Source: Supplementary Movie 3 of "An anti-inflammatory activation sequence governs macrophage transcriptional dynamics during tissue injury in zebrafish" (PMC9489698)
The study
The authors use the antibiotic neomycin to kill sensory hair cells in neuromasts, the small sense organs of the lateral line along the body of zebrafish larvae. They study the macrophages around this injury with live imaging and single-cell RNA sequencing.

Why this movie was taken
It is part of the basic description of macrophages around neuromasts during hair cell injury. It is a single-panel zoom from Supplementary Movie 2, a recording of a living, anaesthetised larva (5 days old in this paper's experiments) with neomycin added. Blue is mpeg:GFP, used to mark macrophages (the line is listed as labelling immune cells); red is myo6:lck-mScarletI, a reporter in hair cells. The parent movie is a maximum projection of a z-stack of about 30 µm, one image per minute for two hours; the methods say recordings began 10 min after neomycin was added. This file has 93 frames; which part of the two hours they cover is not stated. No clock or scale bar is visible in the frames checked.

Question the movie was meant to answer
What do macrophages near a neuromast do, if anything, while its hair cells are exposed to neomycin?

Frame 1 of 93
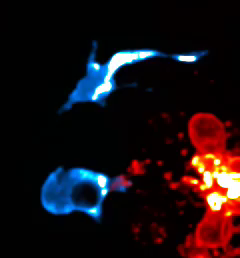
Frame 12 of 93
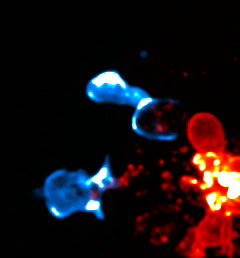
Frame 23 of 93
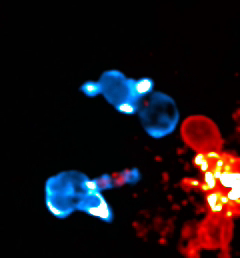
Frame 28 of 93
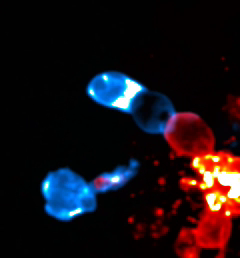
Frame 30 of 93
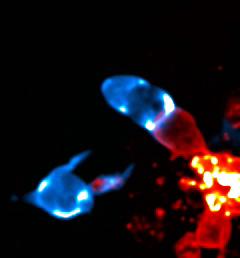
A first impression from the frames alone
The hair cell loses shape and signal only once the macrophage grips it, so the attack itself may have injured it. Seen: the cell is smooth, round and strongly labelled through frame 27. Within about ten frames of contact it deforms, its mScarletI falls to a thin dim outline, its total projected area seems to grow, and it balloons and splits. Other hair cells in the cluster stay strongly labelled, so bleaching is unlikely. Inference: pulling may have detached its cortex from its membrane, ruptured junctions or made it leaky, so the macrophage may hasten death as well as clear debris. The alternative is that the cell was already about to fail, and the macrophage detected this first.

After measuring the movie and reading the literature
Hair cell may falter before macrophage grips it
In the one drug-poisoned hair cell measured, hollowing began half a minute to a minute before visible contact with a macrophage and about two minutes before the grip, most of its fluorescence was spread rather than lost, and cells that no macrophage touched also faded or ballooned, so the movie does not show that the attack injured it.

Neomycin kills lateral line hair cells, and macrophages clear them. The first reader proposed that one hair cell lost shape and signal only when a macrophage gripped it, so the attack might itself injure it. The decisive tests (calcium or leak reporters, depth, a macrophage-free neuromast) cannot be run here. What can be measured does not support the claim, though the margin is small.

The clip is frames 120-212 of Supplementary Movie 2, whose clock runs 30 s per frame. In this one cell, the centre reads 114.6 +/- 2.2 until about frame 23, then 102, 90, 71 and 61 in frames 24-27, while the rim holds through frame 26 and the cell widens. The macrophage first overlaps it at frame 26 and cups it from 28; at sixfold gain a gap remains through frame 25. A region following the cell puts the onset nearer frame 25, and at the lowest threshold the gap is then only one pixel. So fading leads visible contact by half a minute to a minute at best, and contact in depth is possible. An earlier touch, frames 13-14, left the centre unchanged for nine frames.

The signal is mostly spread, not lost: mean brightness falls to about 57% while area nearly doubles and the sum stays within about 10%.

Untouched neighbours give mixed control. Of three measured, two faded to ghosts within about five minutes, macrophages 45-105 px away. They lost signal and became speckled, unlike this cell. The third was a thin, dim ring without macrophages near, matching the balloon look, but it shrank and brightened instead of breaking up. Against my reading, all four touched cells I examined fell apart after touch; the other three had changed beforehand by eye only.

The best reading, about 70%, is that neomycin had compromised the cell and the macrophage seized it at the onset of failure. That matches the source paper's general account that hair cells die and are then engulfed. In PMC7820375, macrophage depletion left hair cell survival after neomycin unchanged, 1.1 against 0.9 cells, though a small hastening would be missed.

Seen: the order of fading, contact and splitting in one cell. Untested: cause, and whether fading means death. Open: whether pulling sped the splitting. The test is the time from first fading to splitting in touched and untouched cells, with and without macrophages.

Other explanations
(1) The grip injured an otherwise viable cell (first reader): about 9%. For: 4 of 4 touched cells examined in Movie 2 fell apart after touch, some within 1-3 frames (touch at 70, collapse by 73; tugging at 88-90, torn by 91-94; the upper-right cell touched at about 118-120 is a dim ghost by 136); at least one untouched cell persisted to the end. Against: fading started before visible overlap; the touch at 13-14 did nothing; 2 of 3 measured untouched cells failed within about 5 min; published macrophage depletion left survival unchanged. By eye, the other 3 touched cells had also changed before touch: one swelling with its bright spots gone by frame 69, one contracted and brighter by 84-86, one ballooned at 86-98. These were not measured.

(2) Mixed: already failing, and the pull hastened detachment and splitting: about 19%. For: the centroid shifts towards the macrophage in frames 27-31 (automatic segmentation is poor after 28), and splitting followed the grip. Against: nothing decisive; no matched untouched detaching cell.

(3) Focus, bleaching or display artefact: about 2%. The cluster patch is stable and the rim holds near 168-174 through frame 26 while only the interior falls; a local depth shift of this cell is not excluded by that patch.

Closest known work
Nearest opened: PMC7820375 (passages). Same: zebrafish lateral line, neomycin, macrophages quickly enter and engulf dying hair cells. With macrophages chemically depleted, surviving hair cells at 2 h were 1.1 +/- 1.2 vs 0.9 +/- 1.0 (p = 0.32). Differs: 100 uM for 30 min, and counts rather than minute-scale single-cell order; survival is near zero in both groups, so a small hastening of death could be missed. Left as new: only the order of fading and contact in one cell, which is an illustration, not a finding.
PMC9489698 (source, opened): phagocytosis of dead hair cells; no single-cell ordering.
PMC11602426 (abstract opening only): most hair cells die within 1 h of acute neomycin.
PMC4867531 (abstract opening only): a C. elegans death needing the suicide pathway plus engulfment; precedent for the mixed rival.
PMC9205596, PMC4336556 (abstract openings only): phagoptosis, killing of viable cells by phagocytes, other tissues.

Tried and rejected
Bleaching or global focus: against, by the stable cluster patch. Duplicated frames: none found in the parent. First registration failed (search window too small), redone. Segmentation in frames 29-41 loses parts of the cell under blue; the sums come from a second segmentation, frames 19-27 and 37-50, cell components only. The centroid-following ROI gives a weaker, later onset than the fixed ROI; both are reported. Later centre fits of the untouched ring are insecure. A look back at the cell at a fixed parent position shows a slow decline from 160 (frame 94) to about 117 (frame 116), but the cell may have moved, so it was not used. Movies 4 and 5: single hair cells not resolvable. Distances in um not given because the scale bar length was not stated in the text read.

